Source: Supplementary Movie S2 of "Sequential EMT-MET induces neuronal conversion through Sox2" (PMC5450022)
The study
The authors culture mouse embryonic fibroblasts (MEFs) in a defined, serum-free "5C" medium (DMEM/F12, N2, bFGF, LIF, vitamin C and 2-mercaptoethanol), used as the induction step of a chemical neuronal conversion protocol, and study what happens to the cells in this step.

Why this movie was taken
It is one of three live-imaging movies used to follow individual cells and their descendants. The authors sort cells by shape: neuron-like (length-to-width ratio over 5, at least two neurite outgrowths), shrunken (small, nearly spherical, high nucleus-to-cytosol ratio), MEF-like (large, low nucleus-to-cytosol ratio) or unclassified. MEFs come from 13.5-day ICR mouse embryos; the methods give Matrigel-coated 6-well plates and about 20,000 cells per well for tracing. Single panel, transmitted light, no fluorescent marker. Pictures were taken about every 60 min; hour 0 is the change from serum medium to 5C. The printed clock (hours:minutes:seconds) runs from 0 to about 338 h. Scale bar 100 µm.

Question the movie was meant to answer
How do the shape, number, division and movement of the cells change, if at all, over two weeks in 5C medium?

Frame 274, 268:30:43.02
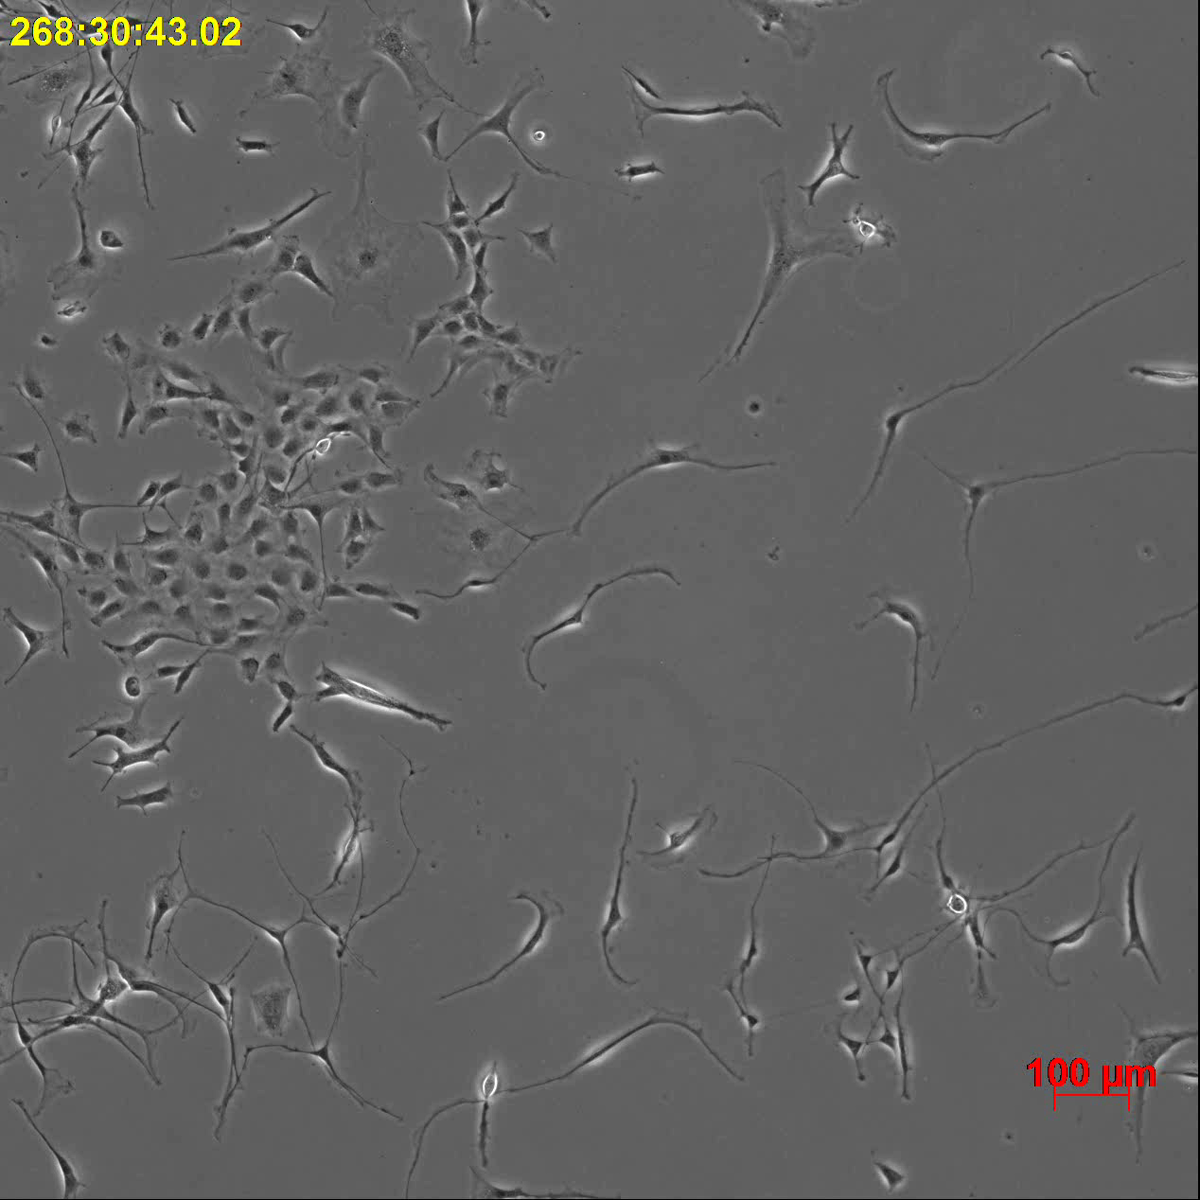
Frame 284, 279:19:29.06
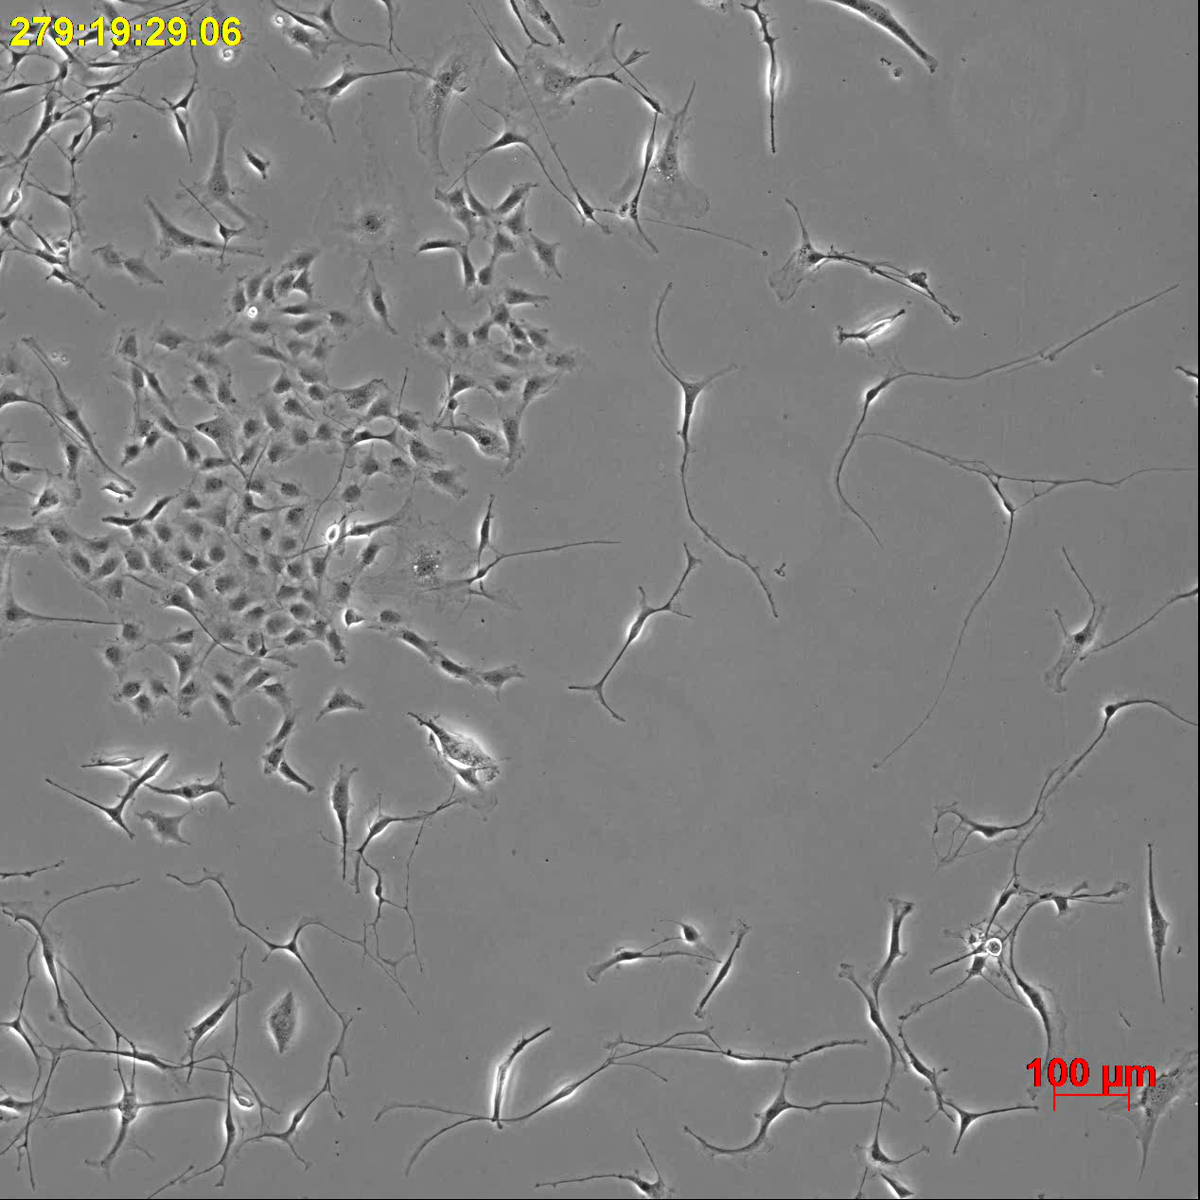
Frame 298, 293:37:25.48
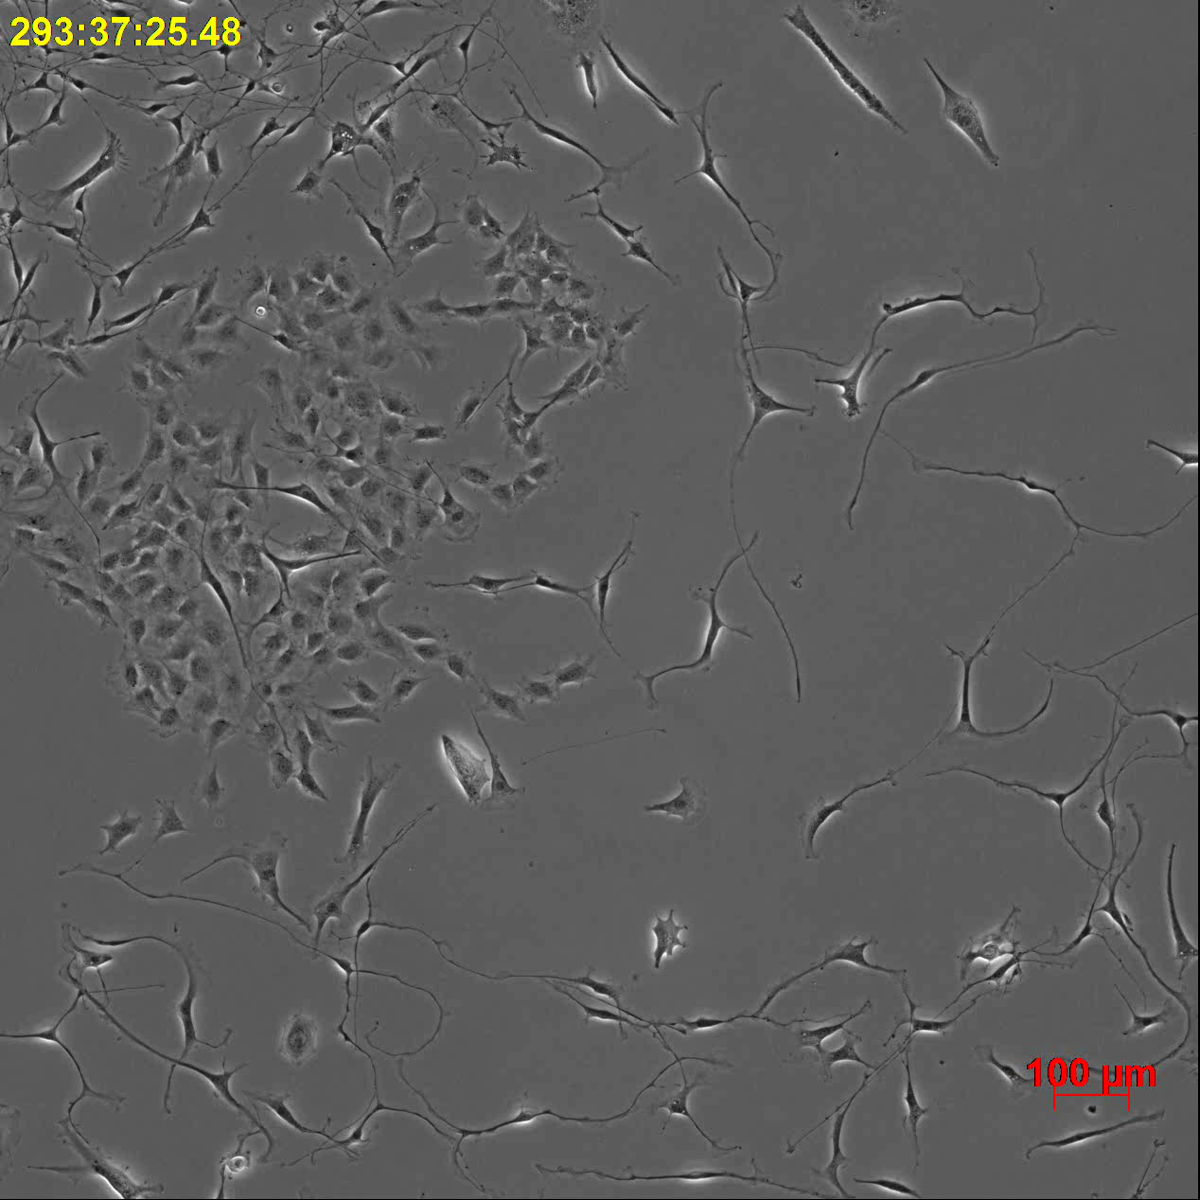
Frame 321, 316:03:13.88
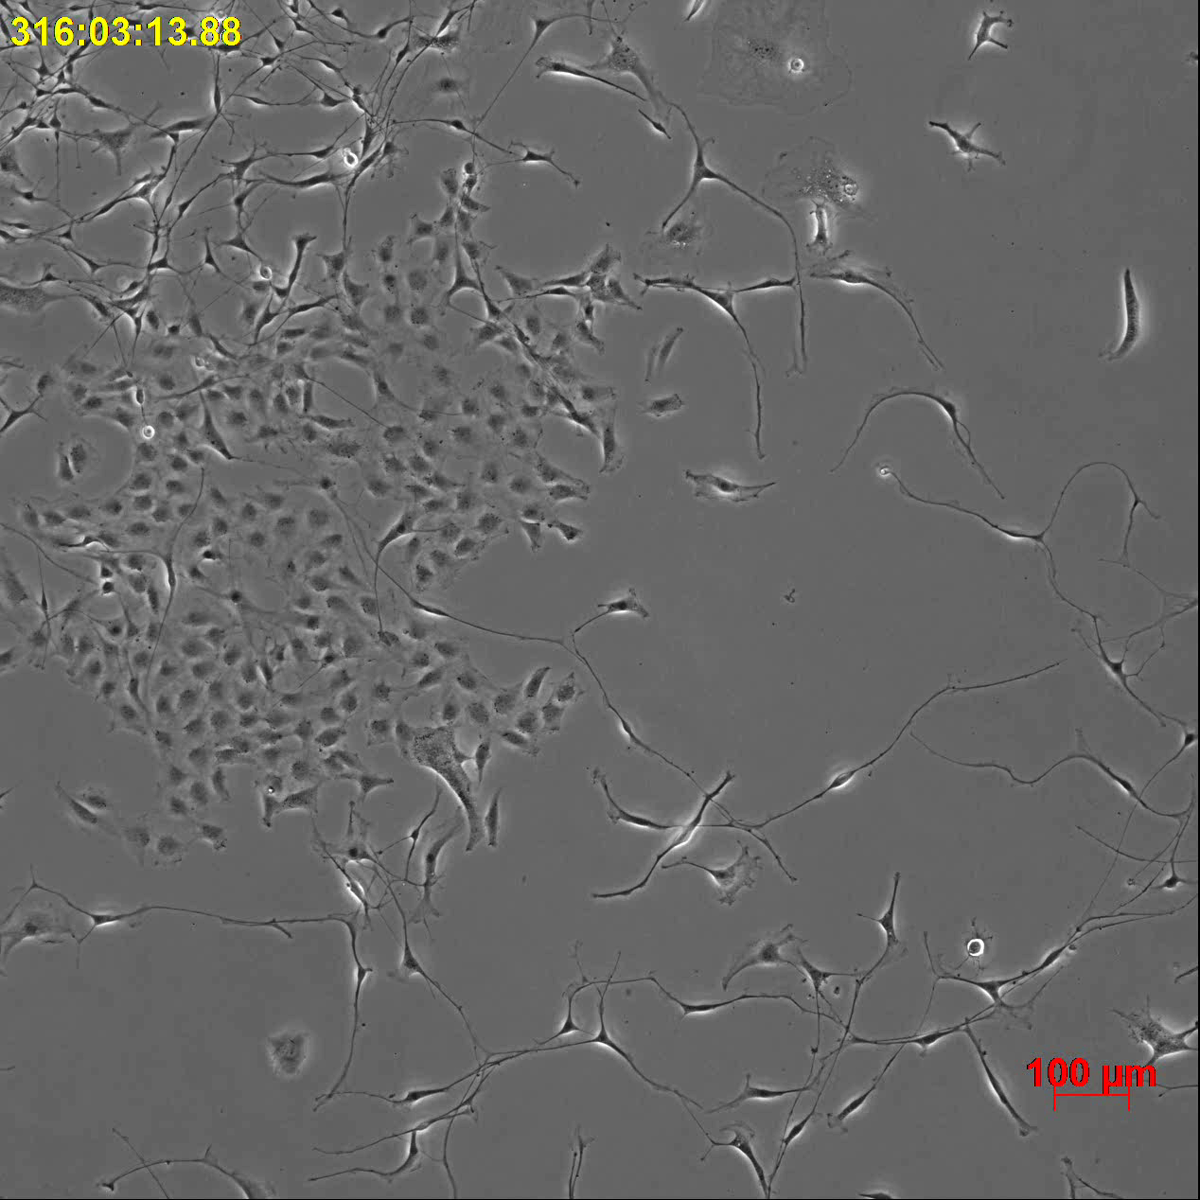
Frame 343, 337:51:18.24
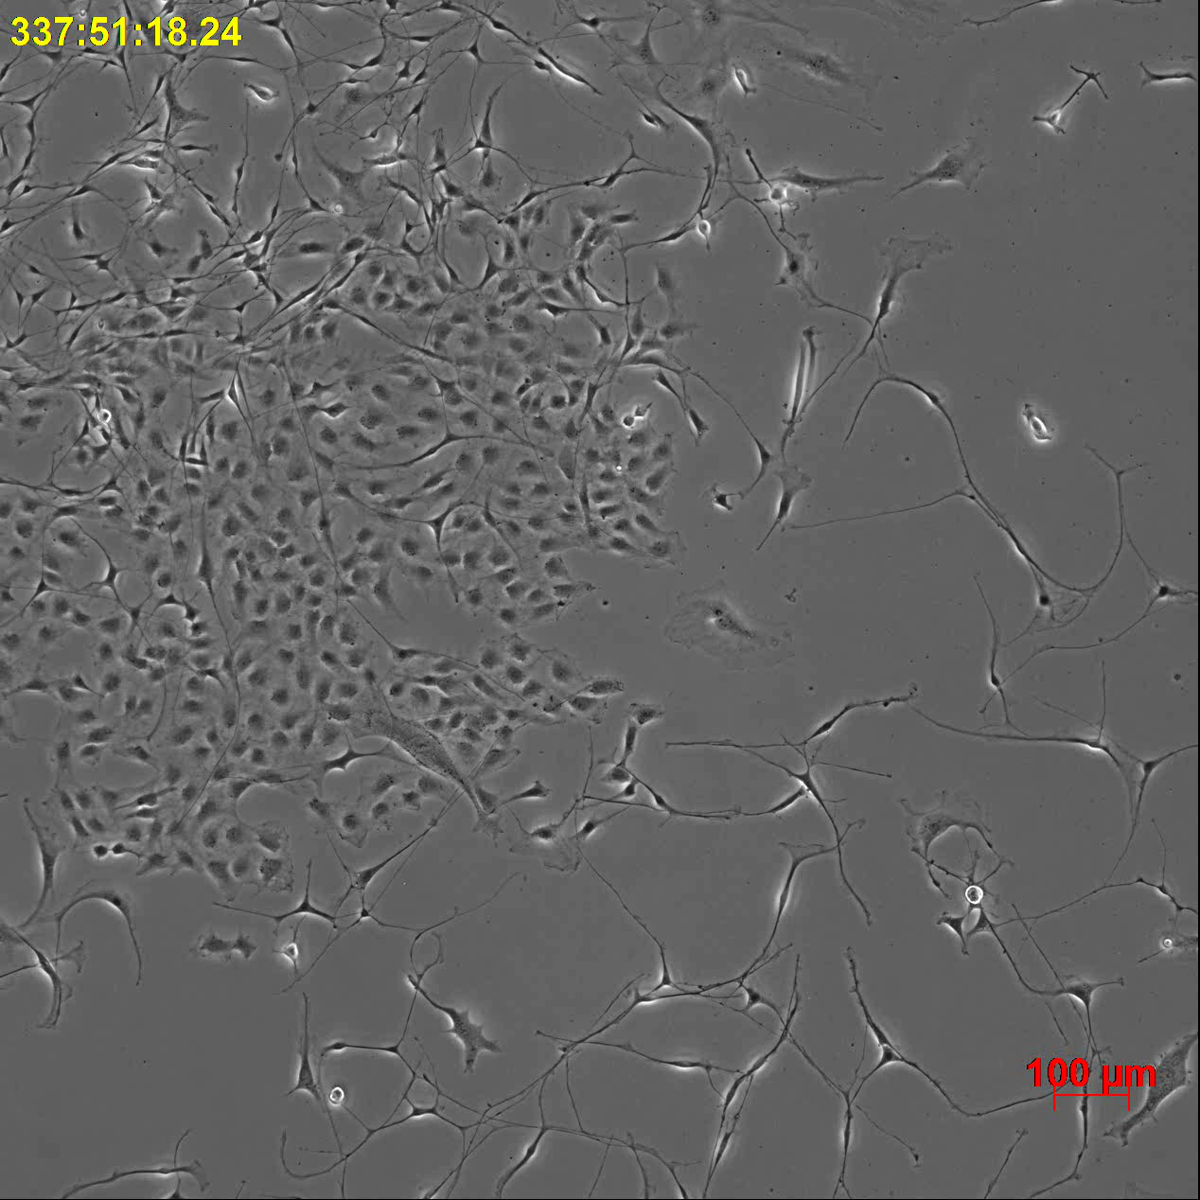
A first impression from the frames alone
Slender cells become abundant although no slender cell is ever seen to divide. A few tiny-bodied slender cells are recognisable from 30 to 150 h. By about 256-338 h many elongated, branched cells form networks along the bottom and at upper left. The notes could recognise no division of a slender cell. The added cells must come from immigration, missed divisions, or shape change in other cells, including colony-margin cells or fibroblasts. Many late network cells look thicker and darker than the first pair, so they may be a different population. This unexplained source is the most direct remaining route by which conversion could be occurring in this field.

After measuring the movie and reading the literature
Late nerve-like cells do divide, as already reported
Long, thin cells do become common late in this dish, but the claim that none is seen to divide is wrong: at least four elongated cells split in two, and the source paper already reports this and appears to print one of them.

First, what is missing: I did not trace the final slender cells back one by one, so how many came from division, from outside the field or from shape change is unknown. The finding's own refutation test is therefore not met. What can be settled is narrower: whether slender cells divide, and whether their source needs a new explanation.

The increase is real as process length. In the lower field it goes from 4.35 mm at frame 240 to about 7 mm at 280-300, dips to 5.7-5.9 at 310-320 and ends at 7.4; at upper left it triples from 2.2 to 6.5 mm, partly inflated by edges of sheet cells. The lower rise starts before frame 200.

The statement that no slender cell divides is wrong. Of 71 bright round candidates outside the sheet, all inspected, 4 are clear divisions of elongated parents into two process-bearing daughters. In the second, the round cell keeps two thin threads. In the fourth, frames 337-339, parent and daughters look neuron-like throughout. The other three parents broaden at times, and I did not measure them against the paper's shape rule. Two more events are probable. Against this, most candidates are loosely attached cells that round and spread again, and 30 inspected earlier candidates gave no clear case.

Other routes operate too. One dividing cell's parent seems to crawl in from the bottom border. The upper-left network starts at the image corner and spreads inward. One cell turns from compact to long-processed. At the sheet's upper border, hourly frames show slender cells against and over the sheet; some margin cells lengthen, but I could not follow one into a lasting slender cell. Conversion of sheet cells is not shown and not excluded.

In the other movies slender cells also become common. Movie S1 yielded one clear division of a process-bearing, broad-bodied cell in 33 sampled hits, with a weak detector.

The source paper already reports the main point: neuron-like cells arise with high, low or no mitosis and some keep dividing. Figure 2f appears to use this very field, including the division at frame 282 and the shape-changing cell. Figure 2c gives long late doubling times, consistent with few late divisions. Fig. 1 and Fig. S3 do not change this.

Cause and lineage stay untested. The earlier 5C study found a spinal-cord contribution, and another induction traced neurons to neural crest. Nothing here adds to those. The finding rests on missed mitoses and is of low interest.

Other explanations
A. No slender cell divides, all gain is immigration or conversion: contradicted by 4 events; about 3%.
B. Immigration is the main source at upper left: fits; about 60%, not traced.
C. Sheet-margin cells become slender: hourly frames 286-297 and 299-310 show slender cells lying against and over the sheet, and some margin cells at its right lobe lengthen in frames 291-297. I could not follow any one from sheet cell to lasting slender cell, nor exclude it; about 15% that it contributes noticeably.
D. Rounded wanderers mistaken for mitoses: true of many candidates, not of the four with paired daughters.
E. A pre-existing neurogenic minority expands rather than fibroblasts converting: untestable in unlabelled images. Fine slender cells are at the right border by frame 72, and spinal-cord removal cut TuJ+ yield from about 40% to about 15% in the authors' earlier paper. About 50% that it contributes.
F. Thick late cells are a different population from the early fine pair: plausible by eye, untested.

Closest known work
PMC5450022 (opened) is the nearest: same cells, same movie, mitotic and non-mitotic origin of neuron-like cells. Left as new: only the local detail of edge entry and the event list for this field. PMC4696146 (opened, passages): same medium; removing spinal cord lowers TuJ+ cells from about 40% to about 15%; no tracing in the passages read. PMC11589197 (opened, passages): Brn2/Ascl1/Myt1l-induced neurons come almost wholly from neural crest, with rare proliferating precursors; differs in induction and uses genetic labels. PMC5347899 (abstract only): MEFs given small molecules make neurons through a neural-crest-like stage; different cocktail.

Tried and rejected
Counting every bright round body as mitosis: rejected, many respread. Frames 165-166, x579 y894: rejected, the larger bright body persists. A doublet detector as a division counter: rejected, it found 1 of 2 known doublets (282 yes, 231 no) and its 33 sampled S1 hits were mostly false. Ridge length as a cell count: not used so. Searches: checks.

